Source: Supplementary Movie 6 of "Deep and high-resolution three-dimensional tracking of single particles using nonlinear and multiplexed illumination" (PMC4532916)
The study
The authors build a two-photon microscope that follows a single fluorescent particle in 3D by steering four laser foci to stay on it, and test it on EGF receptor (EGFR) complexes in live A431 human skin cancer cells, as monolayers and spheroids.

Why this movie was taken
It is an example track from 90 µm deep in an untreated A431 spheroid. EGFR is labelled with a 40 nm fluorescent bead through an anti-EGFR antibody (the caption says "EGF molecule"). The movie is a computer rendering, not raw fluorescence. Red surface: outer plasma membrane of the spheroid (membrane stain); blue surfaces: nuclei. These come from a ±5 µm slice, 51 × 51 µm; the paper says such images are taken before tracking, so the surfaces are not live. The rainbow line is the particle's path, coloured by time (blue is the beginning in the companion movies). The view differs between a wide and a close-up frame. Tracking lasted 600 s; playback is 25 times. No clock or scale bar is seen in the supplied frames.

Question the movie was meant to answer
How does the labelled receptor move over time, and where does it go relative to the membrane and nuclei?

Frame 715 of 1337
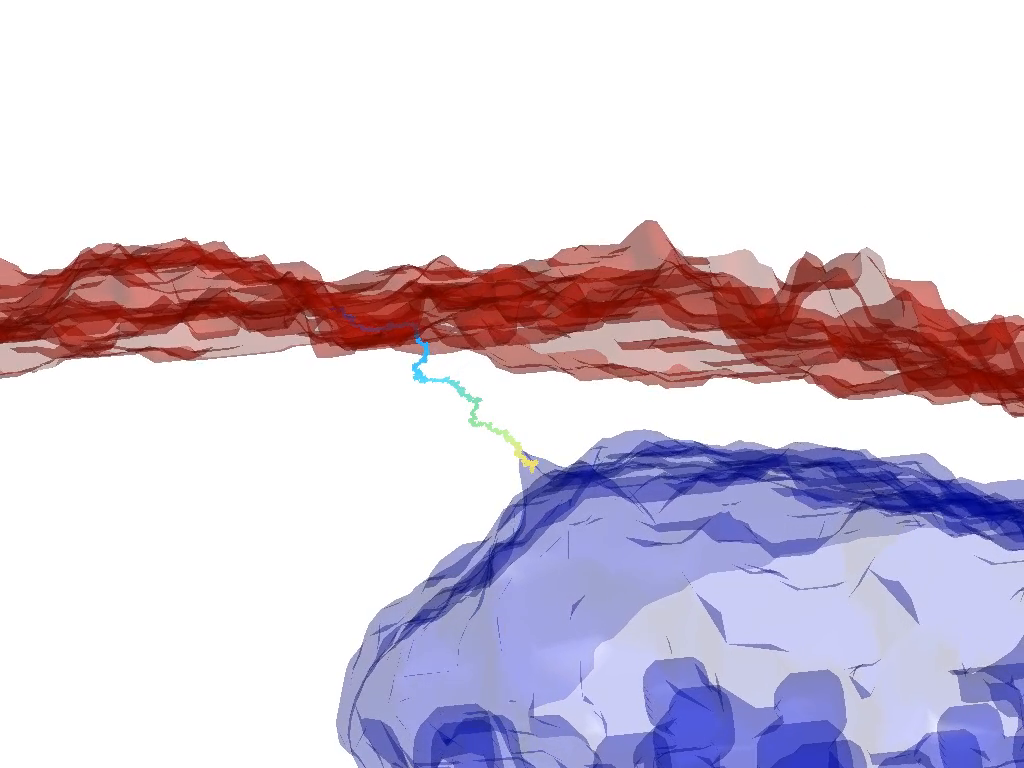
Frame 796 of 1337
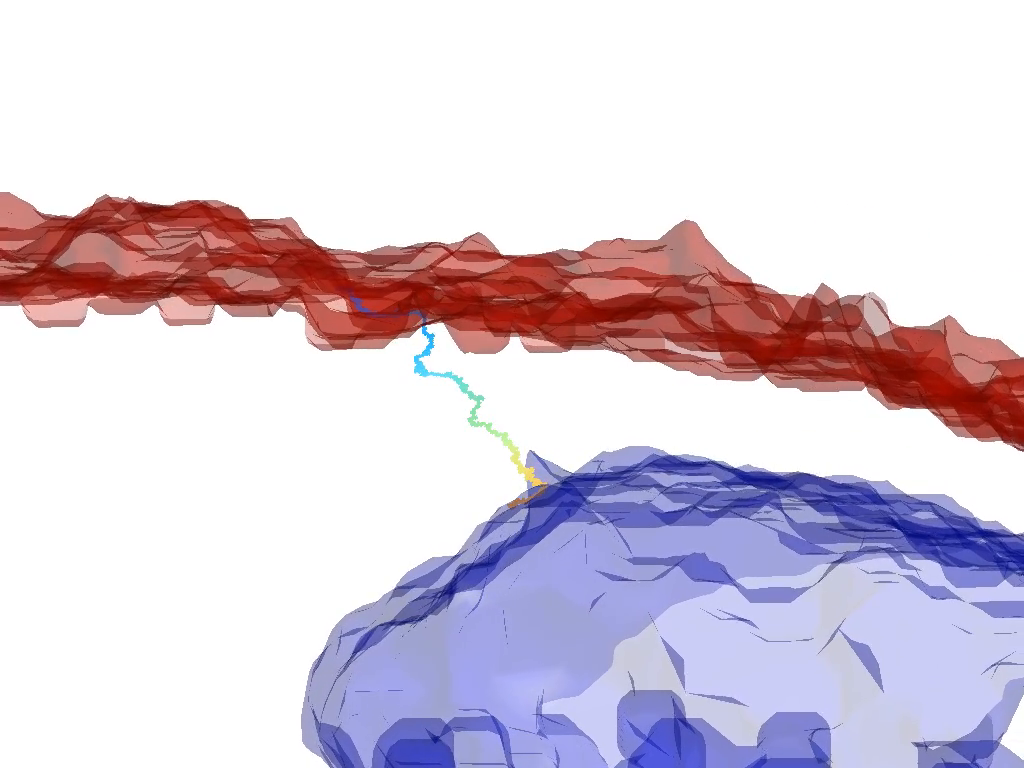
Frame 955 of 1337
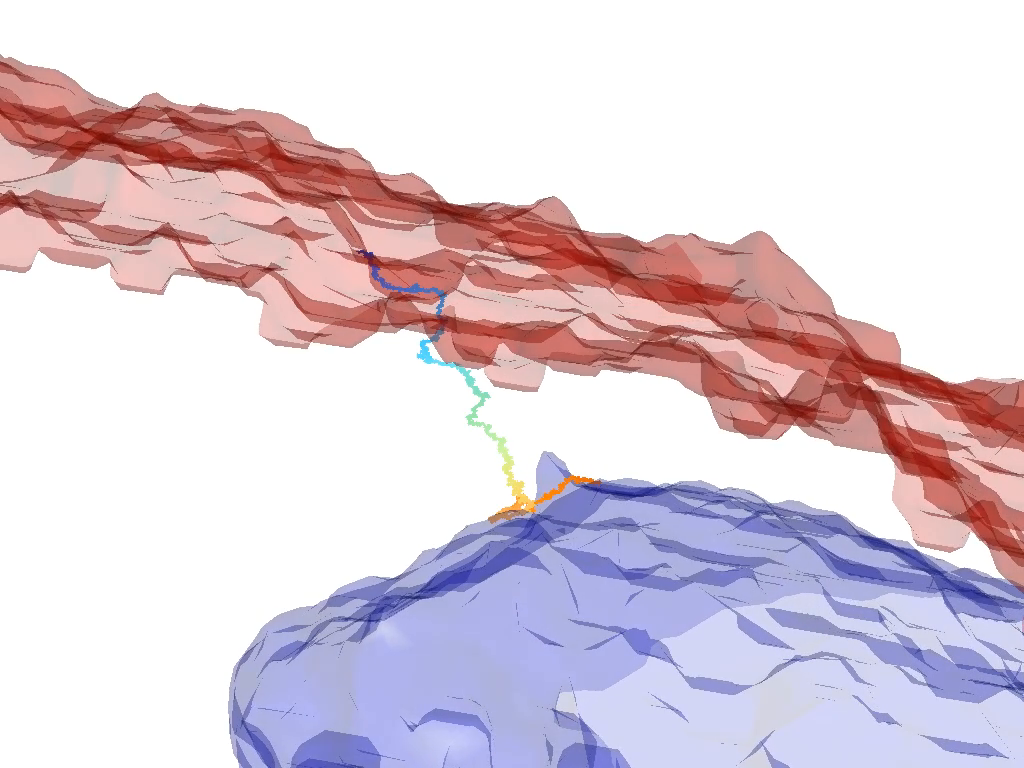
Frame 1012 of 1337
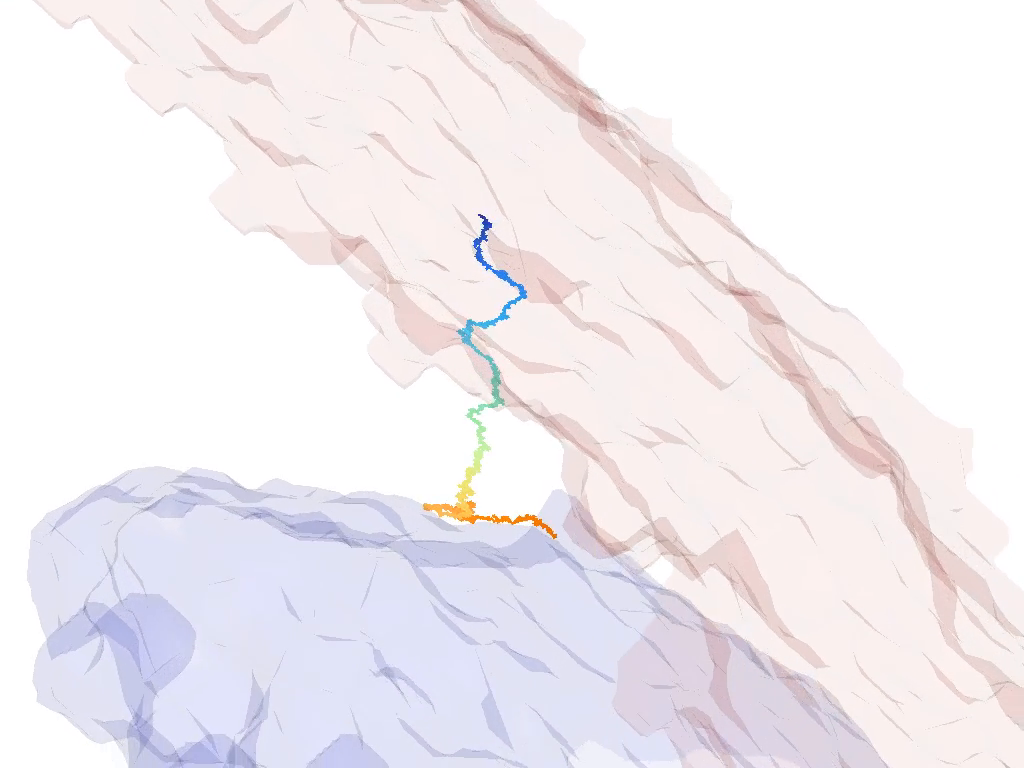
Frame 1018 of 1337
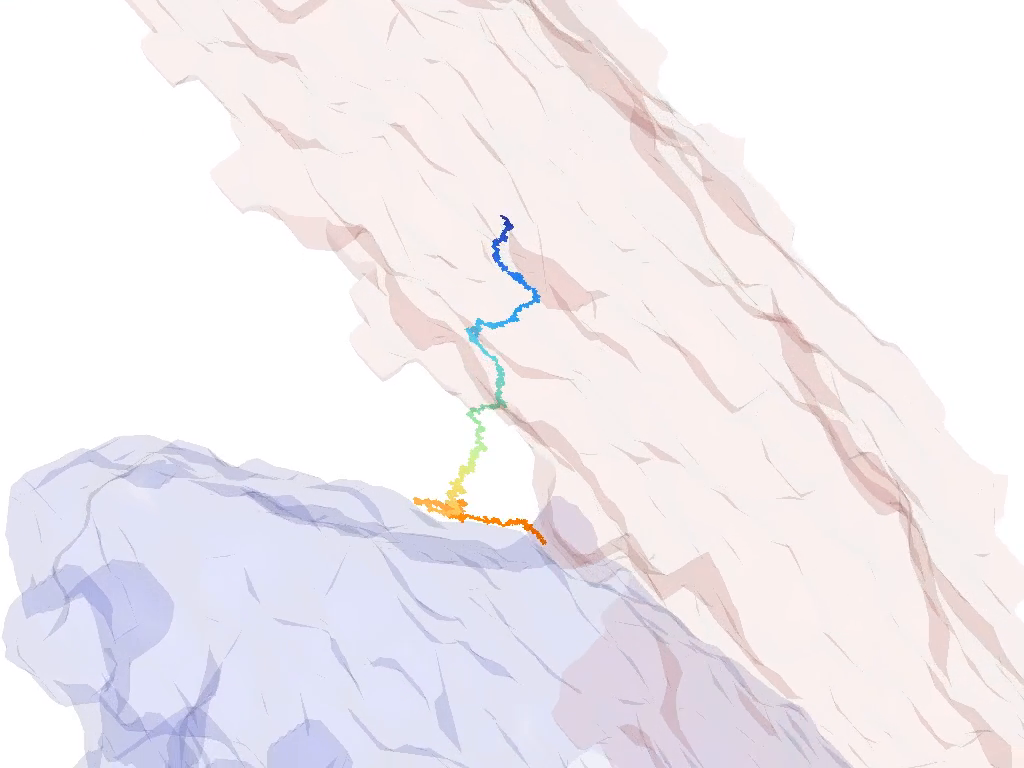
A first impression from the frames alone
Beside the nucleus the complex explores a thin sheet parallel to the nuclear surface, not a line or a ball. Seen in frames: when the nuclear face is edge-on (954, 992-1024, 1336), the knot, the excursion and the last run collapse onto a nearly thin line along the nuclear outline. When the same track is seen face-on (1107-1192), the knot opens into a loop with a side branch, and the last run leaves at an angle. The late motion is therefore broad within the plane of the nuclear surface and narrow across it. The notes record the loop and the alignment separately, but not that together they mean near-two-dimensional movement. Inference: an endosome may be squeezed between the nuclear envelope and surrounding organelles, diffusing along the envelope or its contact sites, or switching among microtubules that wrap the nucleus. One line of microtubule would not give a loop, and free cytoplasmic diffusion would not stay in a sheet. Caveats: one track, and lateral and axial localisation errors may differ.

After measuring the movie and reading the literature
Tracked receptor's late path lies along the nucleus
In the one track available, the labelled receptor's late path lies roughly parallel to the nearest face of the nucleus, but it is no flatter than ordinary random wandering often gives, so true two-dimensional confinement is not shown.

The claim tested is that an EGFR complex, on reaching a nucleus 90 um deep in a spheroid, explores a thin sheet parallel to the nuclear surface. The result first: in 1 of 1 track the late path does lie along the nuclear face, but the test for two-dimensional motion came out against it, and the decisive test, on raw coordinates from many tracks with a live envelope label, cannot be run here.

What is seen. The last third of the movie circles a finished, static path, which let me rebuild it in 3D; the carved path agrees with more than 95% of 116 views. The knot measures about 128 x 92 x 48 nm (sd, line width included), and the final run stays within about 30 nm of its mean height. Its thin direction lies 4-9 degrees from the local nuclear normal and about 77 degrees from the optical axis, or 64 degrees if the reconstruction is mirrored.

What speaks against a sheet. A quarter of unconstrained 3D random walks are at least as flat as this knot. The loop taken alone is about as flat as the median walk and tilts 12-13 degrees from the normal. The anisotropic final knots in 2 of 2 other movies do not lie on a rendered nucleus. Much of the thin side is drawn line. The knot's longest side is about 34 degrees from the axis with the worst localisation. Part of the loop is drawn behind the nuclear surface, which was imaged before tracking, so no gap can be read.

What remains is orientation. A reflecting wall makes the observed flatness and alignment about seven times likelier than no wall, but still uncommon, 2.6% against 0.4%. I therefore favour slow wandering beside an obstacle, followed by a run along its contour. The obstacle's role, the endosome, tethering, squeezing and microtubule switching are all untested.

The authors already state that the trajectory follows the nuclear contour, and Supplementary Figure 14 prints both the edge-on line and the opened loop. Slow endosomes docked at the nuclear envelope and linked with EGFR are known, as is quasi-2D endocytic motion in flat cells. What is added is an angle and a thickness for a printed remark, in one track.

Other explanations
(1) Chance flatness plus choice of view after the fact, ~17%. FOR: flatness within the random-walk range, 2 of 2 other movies have anisotropic knots, one track. AGAINST: alignment of 4-9 deg; joint chance 0.4% before selection.
(2) Axial localisation error or z miscalibration helping to make the plane, ~11% as main cause, likely a contributor. FOR: z error 60-89 nm rms against 16-21 nm laterally; knot long axis ~34 deg from z; Movie 5's knot is stretched along its fitted orbit axis. Given a z-containing plane, azimuthal alignment alone has roughly a 10% chance (inference). AGAINST: the loop is smooth and colour-ordered, and the approach arm is thin.
(3) Genuine near-2D confinement or tethering (envelope or ER contacts, microtubule meshwork, squeezed endosome), ~10%. FOR: ~210 s beside the face, run coplanar with knot. AGAINST: flatness not beyond chance; thickness near line width plus localisation error; mechanism untested.
(4) Cell or nuclear drift or registration error as main cause, ~2%. Surfaces were imaged before tracking and part of the loop lies behind the surface; this forbids reading a gap but does not readily make the loop.

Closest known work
Nearest: the source itself, PMC4532916 (passages and figures opened): same track, contour-following already stated. Left as new: only a measured angle (4-9 deg) and thickness for that remark, in 1 track, with flatness not beyond chance.
PMC4579783 (passages opened): endosomes at the nuclear envelope move at least threefold slower than cytoplasmic ones and appear docked; some travel over the nucleus and stop; EGFR co-localises, A431 fractions used. Same: slow endosomes at the nucleus, EGFR. Differs: no planar 3D single-particle geometry in the passages read.
PMC9035719 (passages opened): endocytic cargo is quasi-2D above 0.1 s and slower near the nucleus. Same: quasi-2D endocytic motion. Differs: the plane is the lateral plane of flat A549 cells, not a nuclear face.
PMC6721735 (search opening only): review of the endosome-to-envelope EGFR route. PMC3447934 (search opening only): quantum-dot EGF-receptor tracking in A549.

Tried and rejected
Rejected: the loop as a single-view drawing artefact (it persists through the orbit); the thin direction as the optical axis. Not resolved with certainty: handedness. Perspective favours the solution used (cost 6319 against 6369 at zero perspective), in which z lies 6 deg from the orbit axis. Against it, its ~0.8 um z range fits the 0-2 um box of Supp Fig 14c less well than the mirror's ~1.9 um. The angle of thin axis to nuclear normal does not depend on this choice. Discarded: a fixed-axis fit with an angle-wrapping error and a hull from free cameras. The outline slope was measured in a window already oriented by the thin axis, a mild dependence. The early random-walk nulls ignore localisation smoothing and nuclear curvature.

